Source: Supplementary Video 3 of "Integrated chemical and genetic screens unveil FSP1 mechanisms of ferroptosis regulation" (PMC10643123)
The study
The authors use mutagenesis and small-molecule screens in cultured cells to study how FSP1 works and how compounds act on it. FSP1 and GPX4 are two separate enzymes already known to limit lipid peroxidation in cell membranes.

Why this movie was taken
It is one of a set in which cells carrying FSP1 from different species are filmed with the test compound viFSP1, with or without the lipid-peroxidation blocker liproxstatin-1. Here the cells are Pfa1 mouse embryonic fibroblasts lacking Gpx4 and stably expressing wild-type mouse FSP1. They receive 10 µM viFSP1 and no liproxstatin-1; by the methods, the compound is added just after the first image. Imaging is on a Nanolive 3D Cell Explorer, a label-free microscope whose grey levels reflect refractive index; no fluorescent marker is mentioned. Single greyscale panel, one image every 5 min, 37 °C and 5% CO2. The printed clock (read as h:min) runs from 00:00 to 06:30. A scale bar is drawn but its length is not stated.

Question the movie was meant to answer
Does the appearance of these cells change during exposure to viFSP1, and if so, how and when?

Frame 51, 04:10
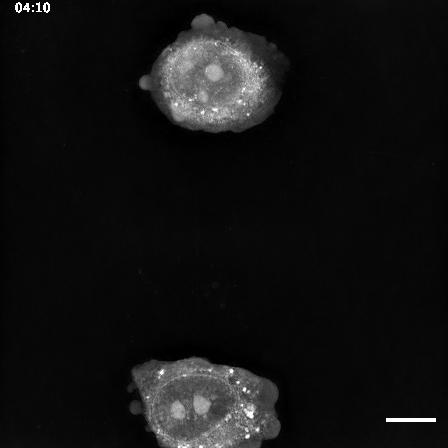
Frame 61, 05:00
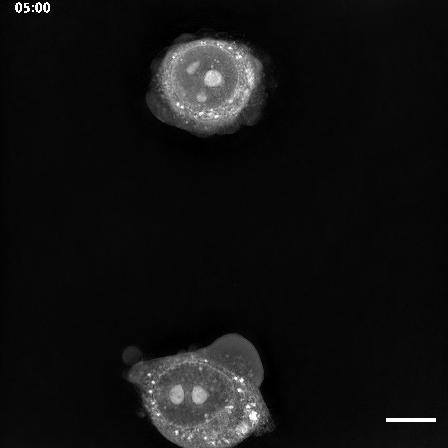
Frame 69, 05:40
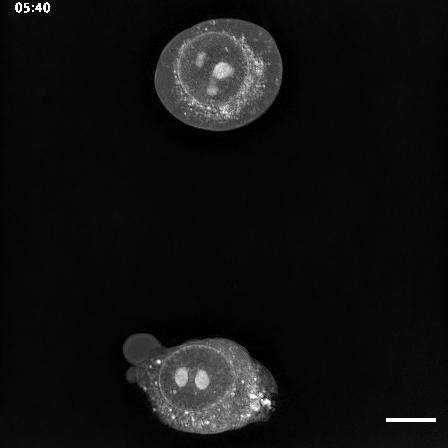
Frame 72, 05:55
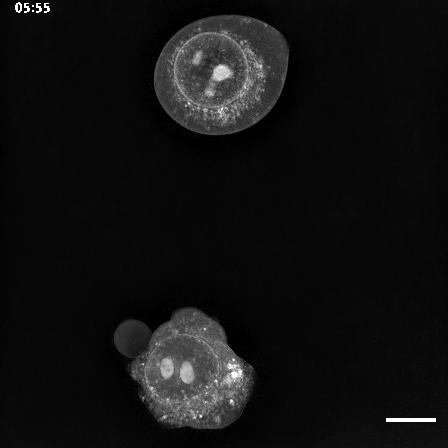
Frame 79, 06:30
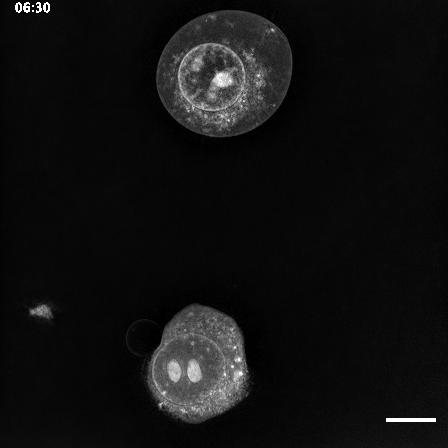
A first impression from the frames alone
A single bleb behaves like a miniature ferroptotic cell: it inflates, stops retracting, empties, and leaves a full-size shell on a living body. Seen: the sphere grows to 05:30 and persists. It dims sharply by 05:55 and matches the medium by 06:00. A thin round shell of nearly unchanged size remains to 06:30 and shifts slightly with the body, so it is probably still tethered. The body stays bright. Inference: protein-sized leakage without collapse suggests pores or a small tear rather than bursting, in a compartment already cut off from the body. A small compartment has more membrane per volume, so it could reach permeability failure before the whole cell. The bleb could then be a sacrificial compartment or an early readout of membrane damage. ESCRT-dependent repair is known in other ferroptotic cells; sealing is not shown here.

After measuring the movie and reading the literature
One bleb empties while its cell stays bright
In one drug-treated mouse cell, a single round surface bubble lost its contents within about ten minutes and left an empty full-size shell, while the cell body beside it stayed nearly as bright for the remaining half hour of the movie.

What is missing comes first: continuity of the neck, permeability to dye, and a liproxstatin-1 control with comparable blebs could not be tested. The claim rests on one bleb, on one of two cells in this movie, and on none in five other movies.

The event itself is real. A small bleb on the lower cell grows from 8.5 to 16.5 px in radius between 05:00 and 05:30, holds to 05:50, dims at 05:55 and is empty at 06:00. A thin shell of similar or slightly larger size remains to the end and moves with the cell. Its interior equals the surroundings while its rim is clearly brighter, which rules out simple loss of focus. The median brightness of the cell body stays close to its earlier value for the remaining 30 minutes.

The interpretation holds in part. During inflation the bleb became brighter as it grew, so the content estimate rose about 13-fold: cytoplasm was entering, and it was not yet a sealed bag. By emptying, free exchange with the body had probably stopped, since an open neck should have let soluble contents drain. This is inference. Against it, the body's summed signal fell 11-14%, of which loss of the bleb from the mask accounts for perhaps 5%; a small leak from the body or a gelled cytoplasm is not excluded.

At 05:55 the bleb is bright on its far side and weakest beside the body. This leans towards a breach near its base rather than evenly spread pores, but it is one frame, the cell was moving, and frame 68 shows a weaker gradient without emptying.

'Miniature ferroptotic cell' is too strong. The upper cell swells and dims over about 70 minutes and keeps signal well above background (lower quartile 89 to 45, background 7), whereas the bleb empties completely within 10 minutes.

The rat-FSP1 movie has a loose analogue: a retraction-fibre remnant rounds up and fades to a ring over about 40 minutes. Its neighbouring cell dims too. The two liproxstatin-1 movies opened show no such shell, but no large blebs either.

The source paper does not describe the event; the figures pointing to the videos show no morphology. The nearest opened paper reports ferroptotic blebs and balloons lost in NINJ1-driven whole-cell rupture; others report a single swelling bleb before breakdown and leakage of individual apoptotic bodies. Seven literature searches found no bleb failing alone on a full ferroptotic body. That single instance is what is new: a modest lead. Fast 3D imaging with cytosolic GFP and neck photobleaching would decide it.

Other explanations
A. Left focus or detached out of view: 0.05; a sharp rim stays in place for 7 frames with a dark interior. B. Contents drawn back into the body: 0.1; the outline should collapse, as other blebs of this cell do, and the body's summed signal falls rather than rises. C. Dilution by swelling only: rejected; 10-20% in radius cannot remove all signal. D. Neck still open, body cytoplasm too gelled or leak too small to show: 0.2; fits the small loss of summed signal and the bleb's late filling. E. Spread-out pores rather than a breach: 0.4; fits the intact shell, fits the gradient less well. F. Frame 72 gradient as a halo or motion effect: halo unlikely (about 7 grey levels at most), motion during capture not excluded, since the cell changed shape between frames 71 and 72. G. Small compartments fail first because of surface-to-volume ratio: 0.3 as a contributor; the rat remnant is consistent, but many smaller blebs of this cell retract without emptying.

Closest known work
Nearest opened: PMC10987646 (passages): ferroptotic macrophages form blebs and balloons that are lost when NINJ1 drives whole-cell rupture. Same death type and loss of balloons; differs in that the cell as a whole ruptures and no empty shell on a full body is described in the passages read. PMC8167089 (passages): a single swelling bleb, then complete membrane breakdown, with ferroptotic nanopores and ESCRT-III; differs in whole-cell loss. PMC12401683 (passages): single apoptotic bodies lose their barrier and contents, NINJ1-dependent; same principle, but apoptotic and already separate. Not opened, search openings only: PMC10657445, PMC9622947, PMC6420883, PMC6024578. Lead from memory, not found by search: annexin-plugged blebs after pore-forming toxins, which would make the sacrificial-bleb idea old. What is left as new: one instance of a bleb emptying alone on a bright body in a ferroptosis model.

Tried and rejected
Ring detector on all six movies: the first run gave no output, the second could not tell shells from texture, the third hit the main shell only after emptying (frames 74, 77) and the rat ring (83, 89) but gave many small texture hits elsewhere, above all in a Lip-1 movie. It is not evidence of absence; absence elsewhere rests on sampled frames viewed by eye. A sealed inflating bleb with conserved content: rejected by the 13-fold rise. Chicken movie ring: already ring-like when first seen, not counted. Human movie: whole-cell ghosts, but no hollow bleb on a full body. Rat analogue weakened: its neighbouring cell also dims, median 86 to 61 against background 27.

